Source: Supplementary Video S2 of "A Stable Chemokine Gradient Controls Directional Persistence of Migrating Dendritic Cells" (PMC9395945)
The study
The authors use flow-based microfluidics and live confocal imaging to ask how mouse dendritic cells sense soluble chemokine in stable and changing environments.

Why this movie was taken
It shows cells in one type of stationary chemokine field, a single standing wave of CCL19 with a symmetric bell-shaped profile (CCL19 supplied at 50 nM). Cells are LPS-matured, bone marrow-derived dendritic cells from Lifeact-EGFP mice (green, F-actin) on a fibronectin-coated 2D surface. Red is 10 kDa dextran Alexa Fluor 647, a stand-in for the CCL19 concentration. Single panel, x10 objective; the concentration varies along the horizontal axis. Lines are automated (Imaris) cell tracks, coloured by time (blue = 0 min, red = 60 min) and already drawn in the first frame; white spheres appear to mark the current position of tracked cells. The caption gives imaging every 2 s for 60 min; the printed clock runs from 0:00:00 to 1:01:07 over 166 movie frames, so the movie seems subsampled. Scale bar 100 µm.

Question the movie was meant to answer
How do dendritic cells move, if at all, at different positions in a standing CCL19 wave?

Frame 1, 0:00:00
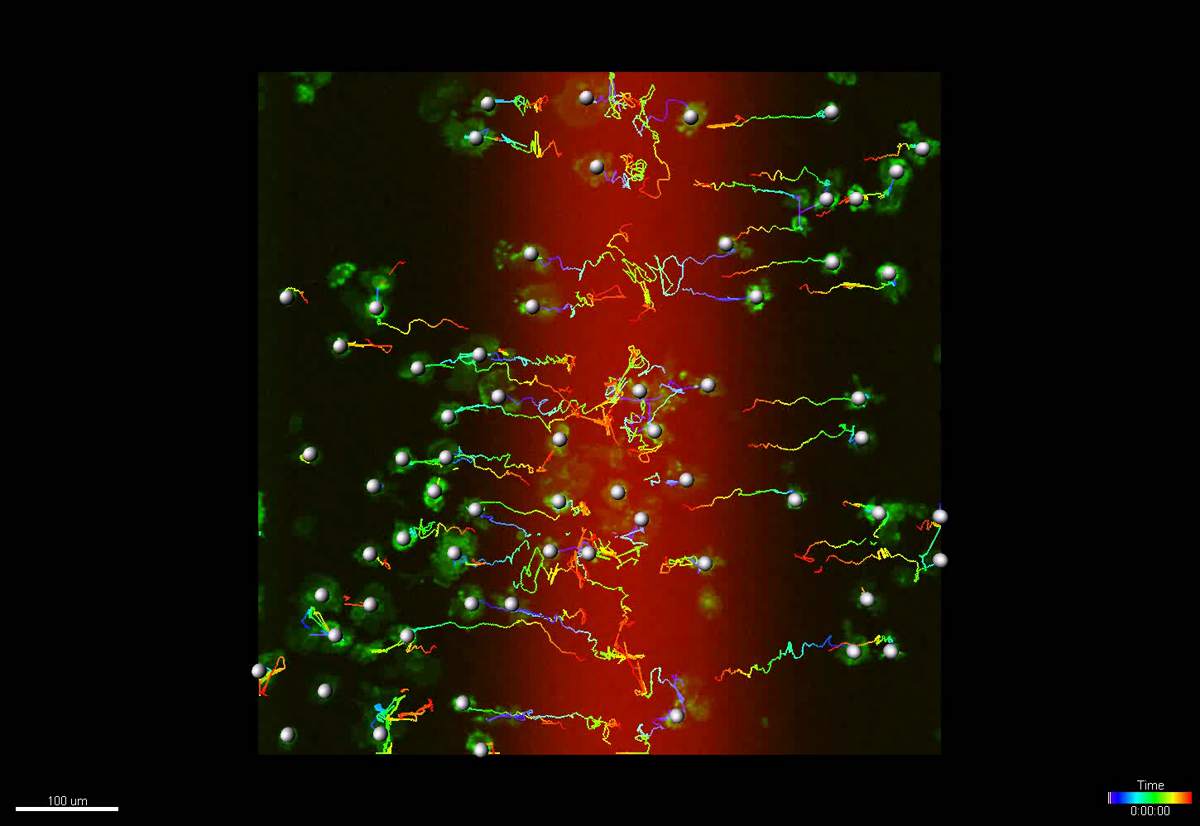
Mature dendritic cells carry CCR7, the receptor that in the body guides them toward lymphatic vessels and through lymph nodes. CCL19 binding activates Gαi signalling, which biases actin assembly toward the side with more occupied receptors. On fibronectin, integrin adhesion gives that actin the traction to pull the cell forward. CCL19 also strongly desensitizes and internalizes CCR7 in other work, so a cell's response may depend on its exposure history as well as on its position.

The standing wave separates two cues. Dextran reports a central crest where concentration is high but the local slope is nearly flat, flanks whose gradients point inward from both sides, and outer zones with little chemokine. The experiment asks which of these positions can steer a cell.

At time zero, Lifeact-labelled cells lie on both flanks, in the crest and in the outer zones, many broadly spread with patchy F-actin; a still frame cannot show whether they are already moving. The pre-drawn tracks preview the hour: flank paths run mostly up-gradient, crest paths are tangled, and several outer cells travel little. Many of the more distant cells have paths coloured mainly for mid to late times, suggesting that they set off later, probably because their local signal is weaker.

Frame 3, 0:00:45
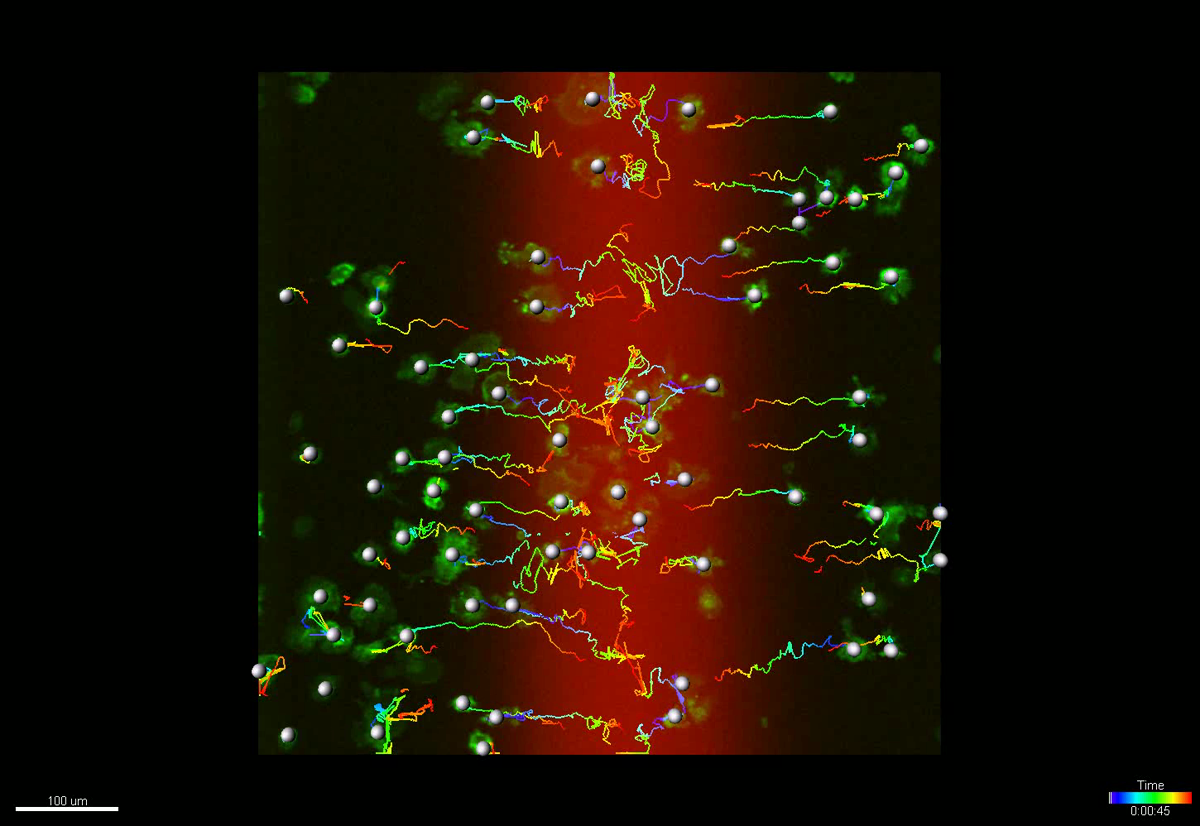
In the first 45 seconds, most dendritic cells stay close to where they began, while the dextran profile is unchanged, so any early steering comes from a steady field. Two cells on the inner flank, near the crest edge, shift steadily up-gradient by roughly 5-7 µm. Here CCR7 probably senses both enough CCL19 and enough slope to bias actin protrusion. Cells farther down the flanks and in the outer zones barely advance, which fits the later departures suggested by their tracks.

The bias is not yet uniform: another flank cell moves several micrometres away from the crest, and a few on the opposite flank edge back slightly. Lamellipodial extension and retraction can shift a tracked centre by this much without the cell body crawling, so such short steps are weak evidence of chemotaxis. Several new spheres mark tracks starting, probably on cells already present rather than newly arriving ones.

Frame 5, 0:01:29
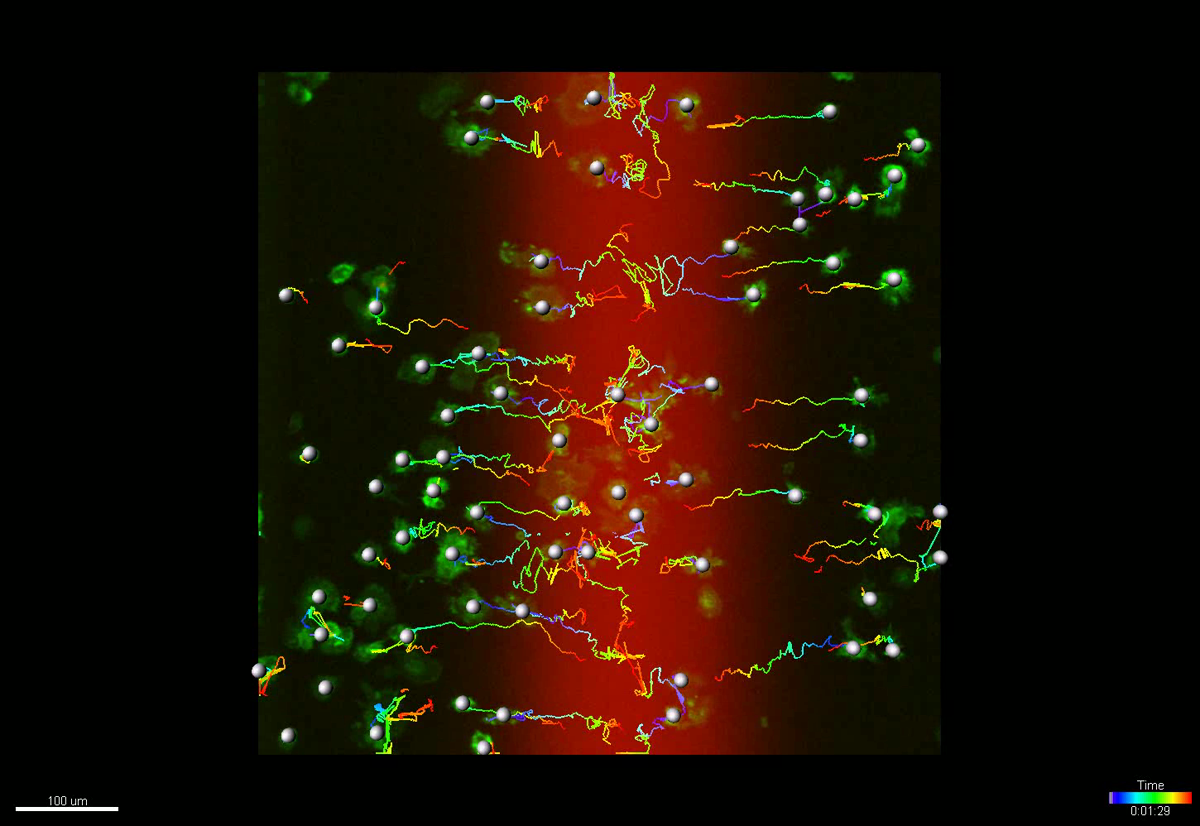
The inner-flank dendritic cells on one side of the wave are now advancing toward the crest, so directional movement is becoming more convincing than a lamellipodial wobble. Two of the cells in the lower half of that flank gain about 7-10 µm in 44 s, and one farther up shifts about 6 µm. With the dextran profile nearly unchanged, CCR7-Gαi signalling is probably holding actin protrusion on the up-gradient side while fibronectin adhesions transmit traction. Another inward shift of about 7 µm is weaker evidence: that marker sits among overlapping, spread cells and only regains what it lost outward in the first 45 seconds, while the Lifeact outline beneath it hardly moves.

The opposite flank has not responded equally: its inner cells stay nearly in place, and one outer cell edges slightly outward. A symmetric field therefore has not yet produced symmetric movement, perhaps because individual cells polarize after different delays. Most outer-zone cells also stay put.

One crest position jumps about 25 µm after its marker briefly disappears. That is implausibly fast for crawling and occurs among overlapping cells, so it probably reflects tracking reassignment, as may a roughly 12 µm outward shift in an outer-zone cluster.

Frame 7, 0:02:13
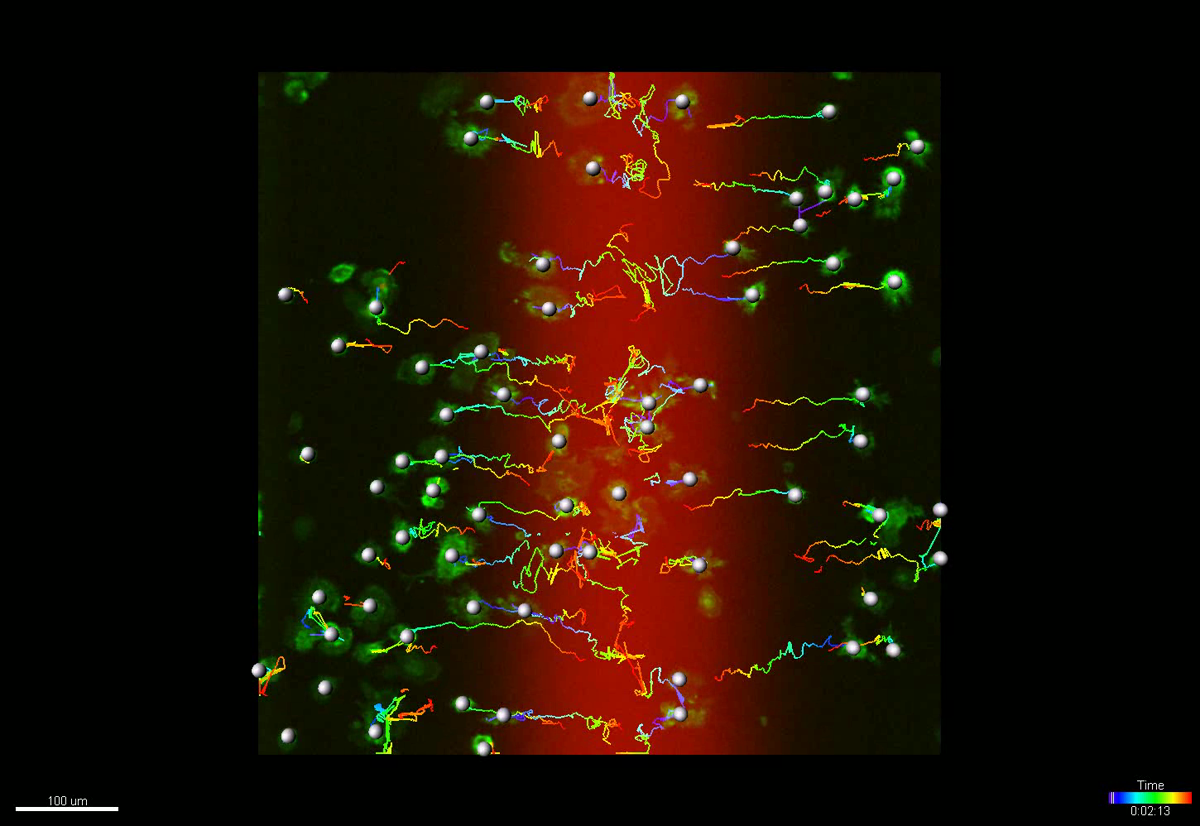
The inward response now reaches the opposite side of the wave, so the earlier one-sidedness looks more like different polarization delays than an asymmetric cue. A dendritic cell at that crest edge shifts about 12 µm inward, mostly in the second half of the interval. That is fast for steady crawling, so it may combine protrusion with a sudden release of trailing adhesions. Facing it, an inner-flank cell gains roughly 6 µm in steady steps.

Directed movement remains intermittent: the lower inner-flank cells that advanced before now gain only 2-3 µm, although the dextran profile has not changed. They are probably pausing while protrusions and fibronectin contacts turn over. Outer-zone cells mostly stay in place.

In the crest, small shifts point in differing directions, as expected with little slope to read. A roughly 30 µm crest jump is again too fast for crawling, and the displaced outer-zone marker returns about 10 µm inward, strengthening the case for track reassignment.

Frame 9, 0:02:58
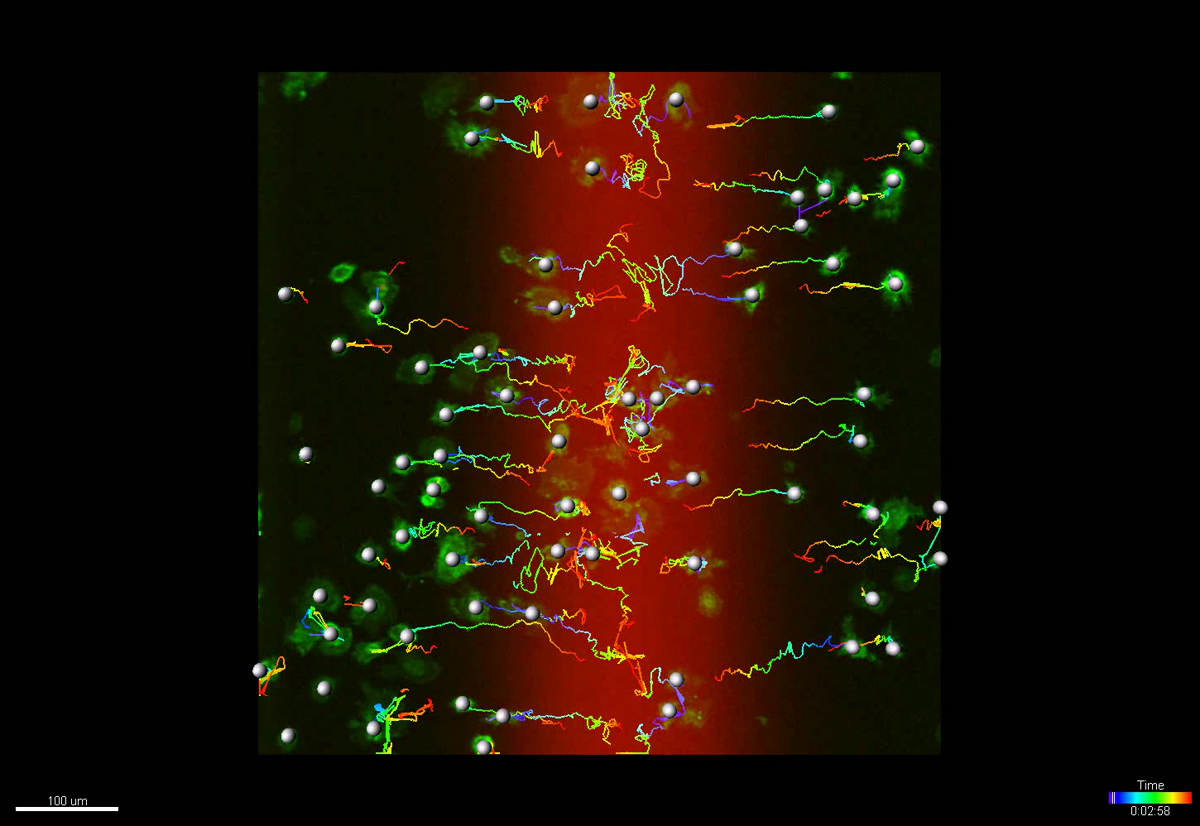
Dendritic cells at the crest edges now converge from both sides, which a standing wave should produce if each cell steers by the slope across its own body. On the side that responded later, three crest-edge cells move inward by about 5-7 µm, while the opposite flank contributes two cells moving roughly 6-8 µm. One of these is a lower inner-flank cell that had slowed, so its slowing was a pause rather than a lasting loss of response. A fourth crest-edge marker shifts about 10 µm inward, but this mostly recovers an outward shift of about 8 µm in the previous interval, so it adds little to the case for steering.

Cells differ in rhythm: the lower inner-flank cell makes nearly all its advance in the second half of the interval, as if a rear adhesion released, whereas most of the others creep in nearly equal steps. Position does not fully determine behaviour: one neighbouring crest-edge cell drifts 3-4 µm outward and others barely move, despite an unchanged dextran slope on the flanks.

Most outer cells remain in place. One outer cell's marker shifts about 7 µm inward, too little to establish chemotaxis yet. In the crest's overlapping cluster an added marker appears, more likely a new track than a new cell.

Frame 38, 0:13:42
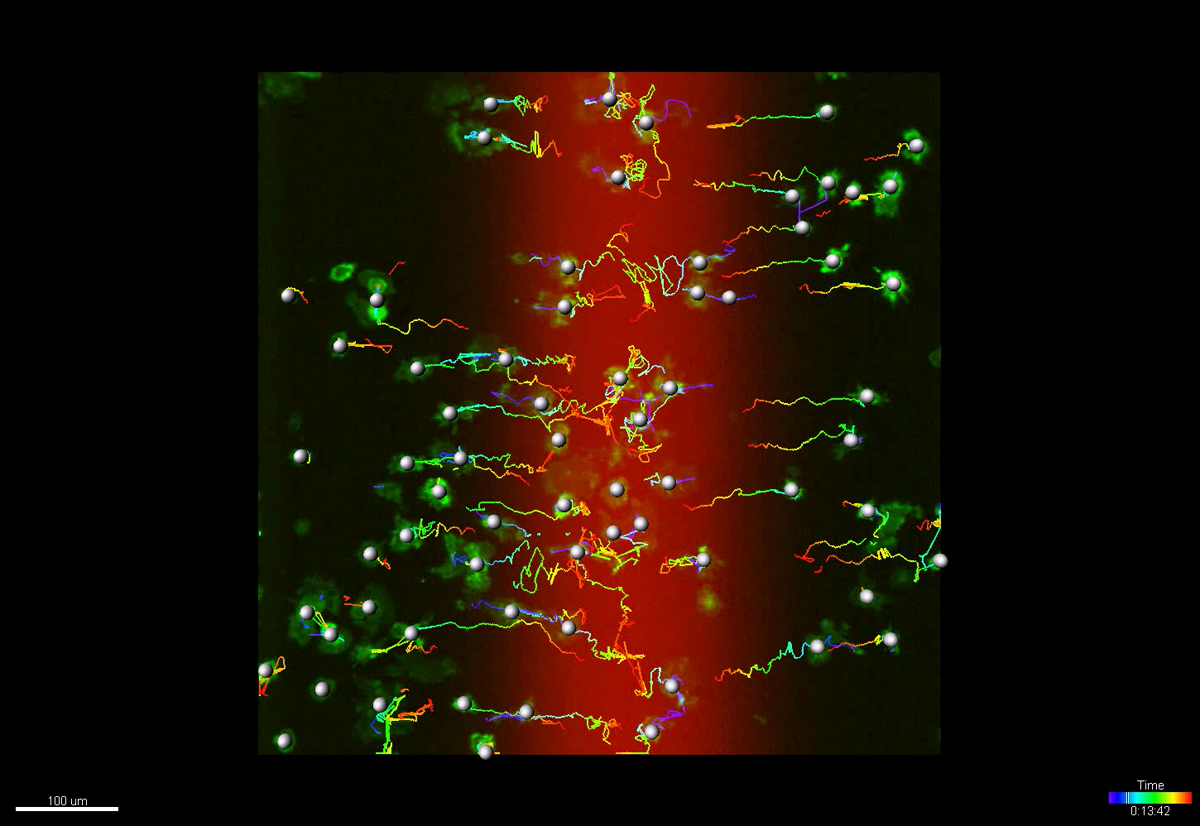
Position in the wave now clearly sorts the dendritic cells: those with both appreciable CCL19 and a slope across their bodies climb, while those farther out mostly wait. Over nearly 11 minutes, several inner-flank and crest-edge cells on both sides advance about 20-35 µm inward, or 2-3 µm/min, too persistent for lamellipodial wobble. One inner-flank cell carries its broad Lifeact front about 50 µm up-gradient, near 5 µm/min, trailing a thin rear; an added marker sits on that rear, so it is not a second cell. With the dextran slope steady on the flanks, CCR7 signalling probably keeps renewing the actin front despite pauses, without desensitization stopping these cells.

Most outer-flank and outer-zone cells remain within a few micrometres of their starts, although they spread and reshape their F-actin, so they look alive and adherent rather than incapable of protrusion. Dextran at the faint foot of one side has dimmed somewhat since the start, so waiting cells there may have even less signal to read. One lower outer-flank cell is an exception, gaining about 34 µm, so the distance at which cells respond probably varies between individuals.

Several crest cells barely move, and one edge cell drifts about 9 µm outward, consistent with weak directional information there.

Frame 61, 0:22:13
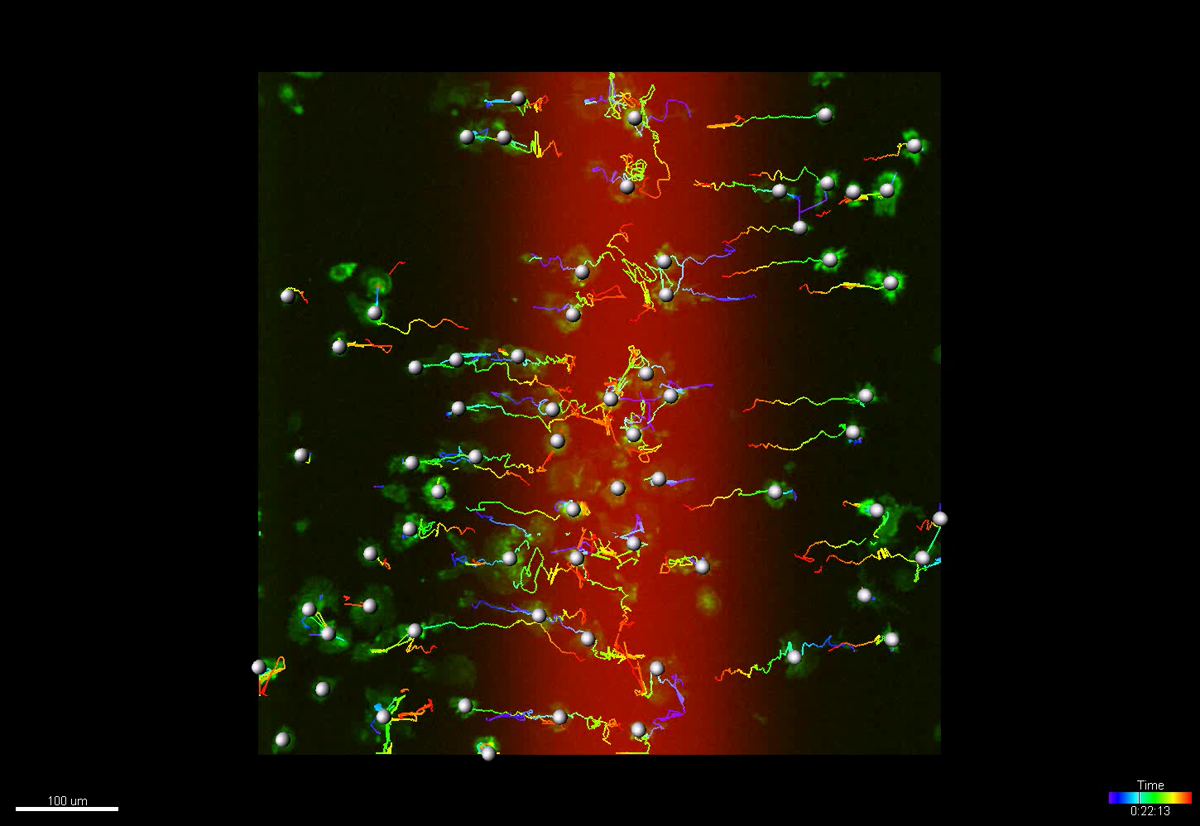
The steady dextran profile still directs flank dendritic cells inward from both sides, so their response to CCL19 outlasts any brief initial reaction. Over 8.5 minutes several gain about 20-33 µm, or 2-4 µm/min, and the lower outer-flank exception climbs another 22 µm or so. Continued climbing as concentration rises suggests that CCR7 desensitization has not erased the directional signal, perhaps because receptor recycling keeps occupancy differences readable.

Two cells from one crest edge are now roughly 30-35 µm deeper, in the crest, although close markers make their identities uncertain. Other crest cells barely shift or move obliquely, as expected where high CCL19 supplies little slope.

Most outer cells remain within a few micrometres of their earlier positions despite visible F-actin, so waiting alone has not triggered migration. A newly tracked flank cell, however, moves about 16 µm inward in the last 2-3 minutes, probably a late starter rather than a new arrival.

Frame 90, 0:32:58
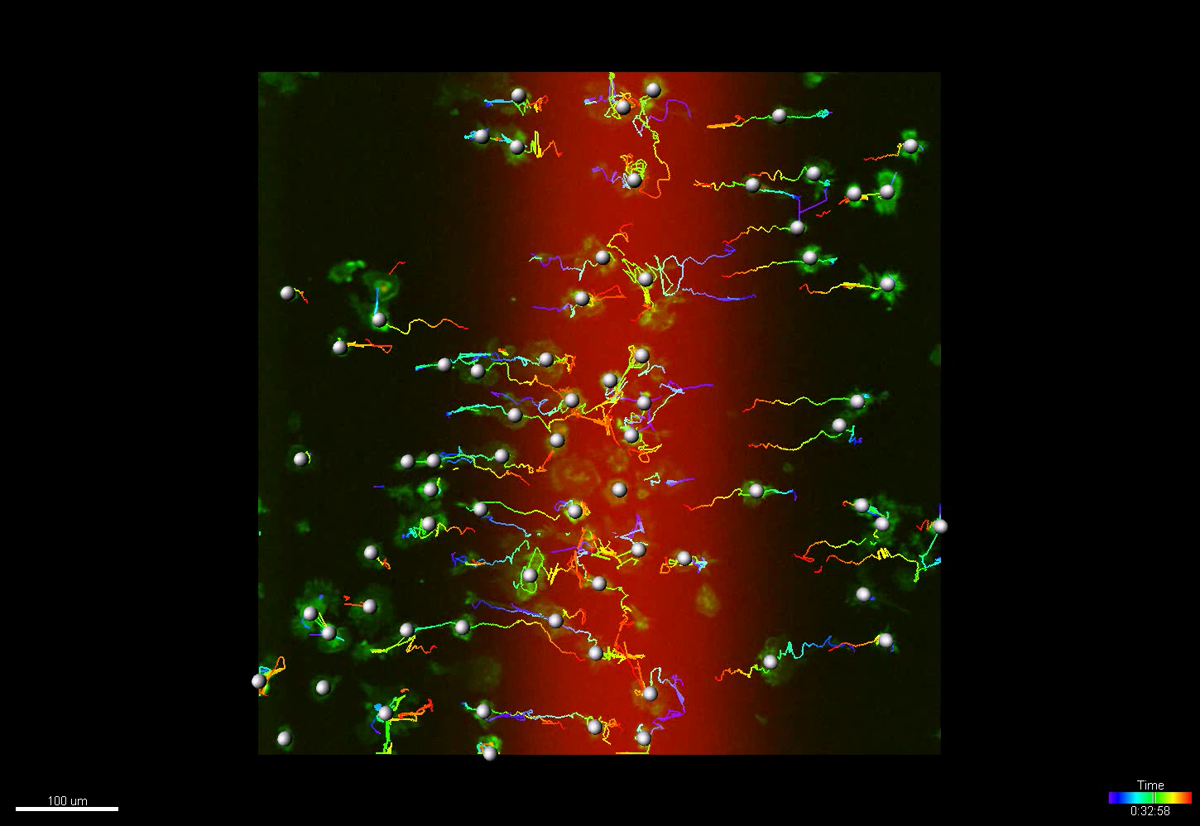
Recruitment is spreading down the flanks: dendritic cells that had barely left their starting points now polarize and climb a dextran profile that has not changed. The clearest late starter, an outer-flank cell, hardly moved during the first 22 minutes but then advanced about 45 µm, roughly 4 µm/min. Several neighbours on that side gain 8-20 µm. This qualifies my earlier remark that waiting does not trigger migration. Near the detection limit, a cell may need time before a chance protrusion is stabilized by its weak CCR7 signal.

Across the wave, flank cells gain about 20-35 µm, and one appears to cover nearly 50 µm, although a new marker nearby makes its identity less certain.

Where the slope flattens, directional steering weakens. One crest cell shifts about 25 µm mainly along the crest, and several barely move, so high CCL19 permits motility without giving it a direction. The farthest cells still stay put, keeping their F-actin.

